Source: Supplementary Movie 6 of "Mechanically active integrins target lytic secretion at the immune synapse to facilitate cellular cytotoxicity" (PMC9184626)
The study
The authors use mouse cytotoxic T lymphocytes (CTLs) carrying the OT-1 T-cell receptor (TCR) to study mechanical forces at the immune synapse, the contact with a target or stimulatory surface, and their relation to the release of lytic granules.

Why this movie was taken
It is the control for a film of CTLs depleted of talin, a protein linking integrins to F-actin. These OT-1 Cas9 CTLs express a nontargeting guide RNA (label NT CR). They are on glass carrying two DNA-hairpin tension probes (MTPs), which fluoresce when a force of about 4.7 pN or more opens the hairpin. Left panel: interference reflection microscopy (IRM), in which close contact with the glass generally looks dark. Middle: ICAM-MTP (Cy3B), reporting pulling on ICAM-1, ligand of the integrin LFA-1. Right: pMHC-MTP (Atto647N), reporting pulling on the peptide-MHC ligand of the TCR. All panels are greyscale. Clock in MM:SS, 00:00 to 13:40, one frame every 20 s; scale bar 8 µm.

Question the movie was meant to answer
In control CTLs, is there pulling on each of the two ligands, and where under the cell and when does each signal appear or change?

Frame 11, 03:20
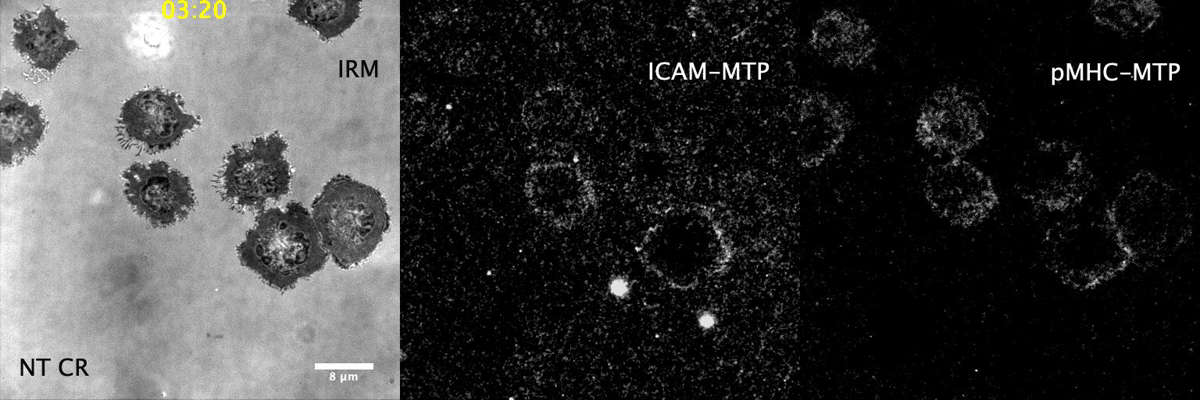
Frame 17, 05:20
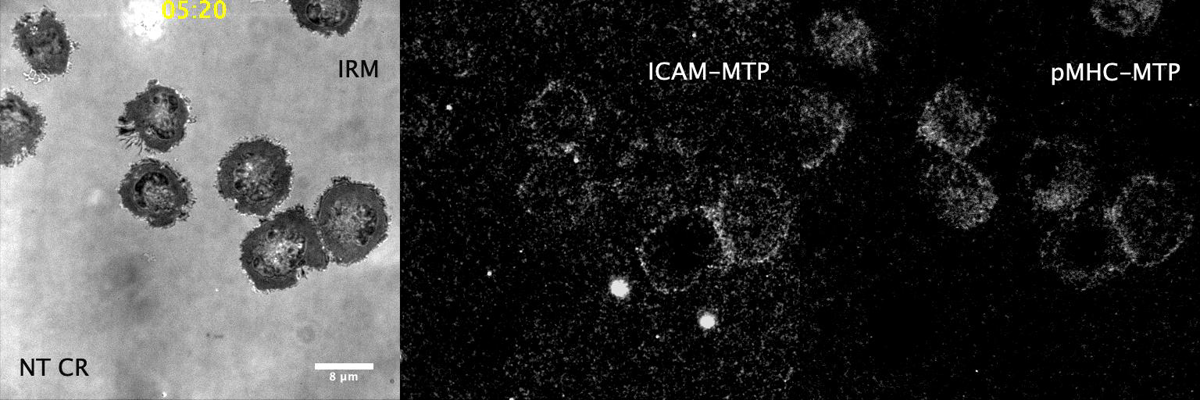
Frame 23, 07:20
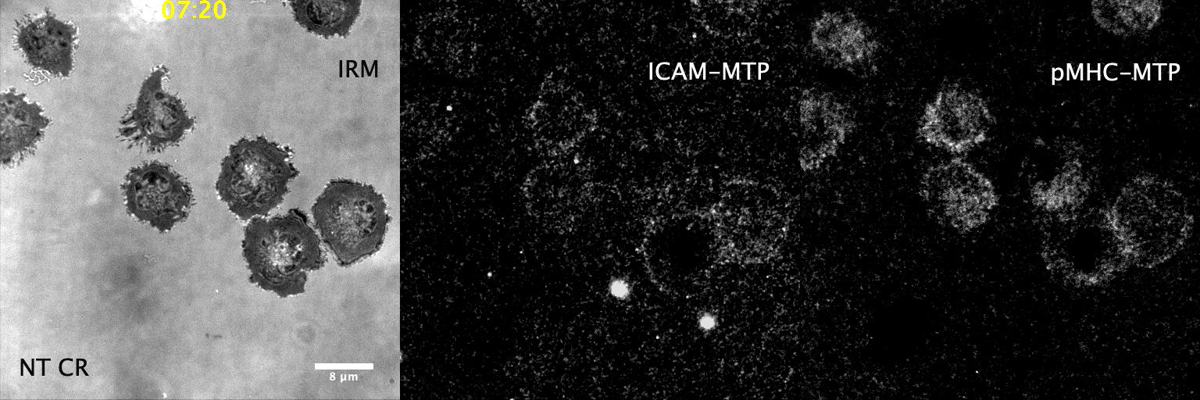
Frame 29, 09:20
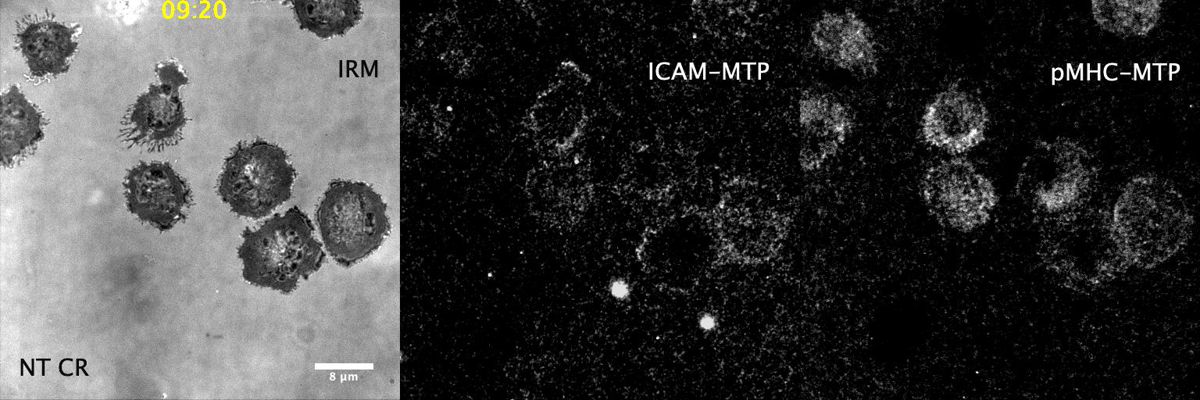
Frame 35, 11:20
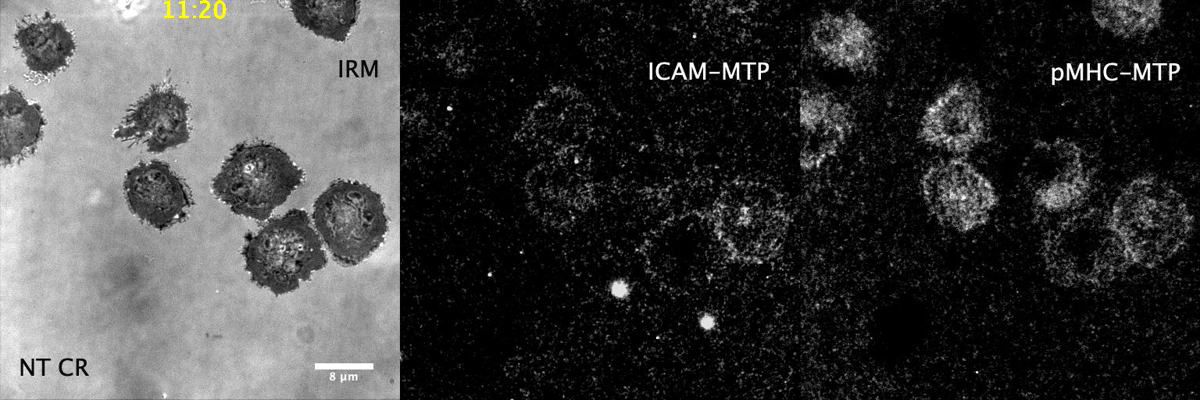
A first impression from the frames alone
A stable, off-centre TCR-force domain beside a persistent force-free pocket. Frames: by 02:20 the pMHC-MTP ring encloses an off-centre void. From about 03:40 the signal condenses into a patch on the opposite side, while a thin peripheral arc often still closes the outer side of the void. Patch and void keep the same orientation to 13:40, although the cell frays, re-spreads, turns angular and rounds again, and its LFA-1 ring has gone. The void overlies a pale IRM spot. Inference: a fixed internal polarity (centrosome and granule pole, nucleus, or lifted membrane) may set where TCRs can pull independently of the edge. The void might be an actin-poor, organelle-docked zone, or simply a place where the membrane stands off the glass. Probe already lost there would look the same.

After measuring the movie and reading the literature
Off-centre dark pocket beside a pulling patch
One killer T cell keeps a bright patch of receptor pulling beside an off-centre dark pocket for over ten minutes; such dark pockets occur in cells with an unusually bright, probably raised, spot in the contact image, and whether the cell stops pulling there or the force probes are missing cannot be told.

Tests that are missing come first: no probe-density dye, calibrated height or organelle marker exists in these films, and my best substitute for a density dye came out weak. With a selection-matched null, 11% of bare-glass patches are as dark as the central void in either channel. Missing probe is therefore possible, not established.

The observed pattern is real. In the central cell a pMHC-MTP crescent, brightest 4.5 µm from an off-centre void, persists while the void's bearing stays at 123-145° from frame 9. The void is present from the first frames; the patch brightens mainly between frames 12 and 17, and its brightest point sometimes jumps along the crescent. ICAM signal is lost at the same place, so the void is not specific to the TCR. The cell hardly moves over the glass, so cell-fixed and glass-fixed positions cannot be separated.

Voids clearly below the local bare-glass median in pMHC occur in 5 of 14 well-framed cells, 2 of 6 here and 3 of 8 talin-depleted cells in Movie 5. All 5 have a very bright IRM structure (0.96-1.14 of background); the other 9 do not (0.53-0.85). The cutoff was set after looking, and the brightest point coincides with the void only in the two main-movie cells, but raised or folded membrane is now the best reading (about 45%). One Movie 5 cell repeats an off-centre void from frame 12 to 39, yet without bright IRM and beside dark glass.

Probe loss or masking (about 30%) may add to it. For: ICAM here fell to 0.18 of its early value, and a landing cell's core went from 12-14 to zero as a ring formed. Against: the null above, an inconclusive speckle test, and that core being dim before landing. The patch is probably live force: strictly vacated pixels lose most pMHC signal (15.4 to 3.1), although a looser test kept most of it.

So the 'lifted membrane' branch of the first reader's inference gains support; centrosome or granule polarity is untested, and 'force-free' is unproven.

The paper shows what appears to be this field in Fig. 6b without comment; Figs 5 and 8 do not analyse it. The nearest work, PMC8880789, has asymmetric TCR and LFA-1 force zones and ICAM-1 loss under T cells. Left as new is the persistent two-channel pocket in a stationary CTL, seen without confounding in one cell.

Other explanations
1. Probe lost or masked under the void; about 30%, and may accompany lifting. Deciding test, an always-on probe dye, cannot be run. For: central-cell void below near bare-glass median in pMHC (0.9 against 7.5) and ICAM (1.9 against about 7); ICAM ratio late/early 0.18 against bare-glass minimum 0.21 in 500 overlapping discs; a Movie 5 landing cell's core was 12-14 in f13-15 and 0.0 from f20. Against: with a selection-matched null, 11% of bare patches are as dark as the central void in each channel; lower cell 28% pMHC, 3% ICAM; Movie 5 voids 11%, 0%, 0% pMHC. Only 2 of 5 voids are thus exceptional in pMHC. Movie 5 ICAM is near zero and cannot test this. ICAM speckle correlation 0.60 sits inside the bare-glass spread. That Movie 5 core was dim (0-0.2) before landing. Early ICAM may include force.
2. Fixed centrosome, granule or nuclear polarity sets the domain; about 12%. For: stable bearing. Against/untested: no marker, cell and glass frames inseparable.
3. Uneven coating or earlier footprint; about 10%. For: dark bare areas exist, 11% null, Movie 5 off-centre cell borders dark glass. Against: ICAM here matched bare glass in f1-3 (9.1 against 9.9).
4. Processing or display artefact as whole cause; about 3%. Contrast drift is real; authors' background processing unknown.
5. Patch as residue left on the glass: weakened, not excluded. Strict vacated-edge test: pMHC 15.4 to 3.1, ICAM 34.0 to 1.7; but the loose test kept most pMHC (33.2 to 25.5), and patch speckle stays correlated (0.64 over 8 frames; 0.46 over 20).

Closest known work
PMC8880789 (opened, passages) is nearest: OT-1 cells on dual TCR and LFA-1 hairpin probes; LFA-1 force moves from centre to edge, TCR force sits in the focal zone of migrating cells; ICAM-1 TGT fluorescence is lost under cells. What is left as new: in a stationary CTL, a persistent off-centre void in both channels beside a pMHC patch, over a bright IRM spot (1 cell; a confounded similar one in Movie 5).
PMC10360067 (opened, passages): three-strand hairpin probes degrade or disassemble and are internalised under HeLa cells; different cell and hours.
PMC10958510 (opened, passages): without added enzyme, signal under OT-1 cells rises slightly, which speaks against general fast probe loss.
PMC12107191 (opened, passages): B cells extract antigen from DNA tethers.
PMC4448150 (opened, passages): CTL synapse actin depletion where centrosome and granules arrive; no force map.

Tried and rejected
First script failed. My earlier lead claim, that the void is exceptionally darker than bare glass and so probably lacks probe, did not survive a selection-matched null (11% of bare patches as dark) and was demoted. Loose and strict vacated-edge tests disagree. Speckle test inconclusive; Movie 5 bead tracking locked on a fixed point, with early drift up to 14 px, so only post-landing frames there are used. Segmentation in a check included one non-cell shade (126,270) and three cut-off cells, left out of the 14. Literature searches 18-20, 23, 24, 28, 29, 33 found no report of this void.

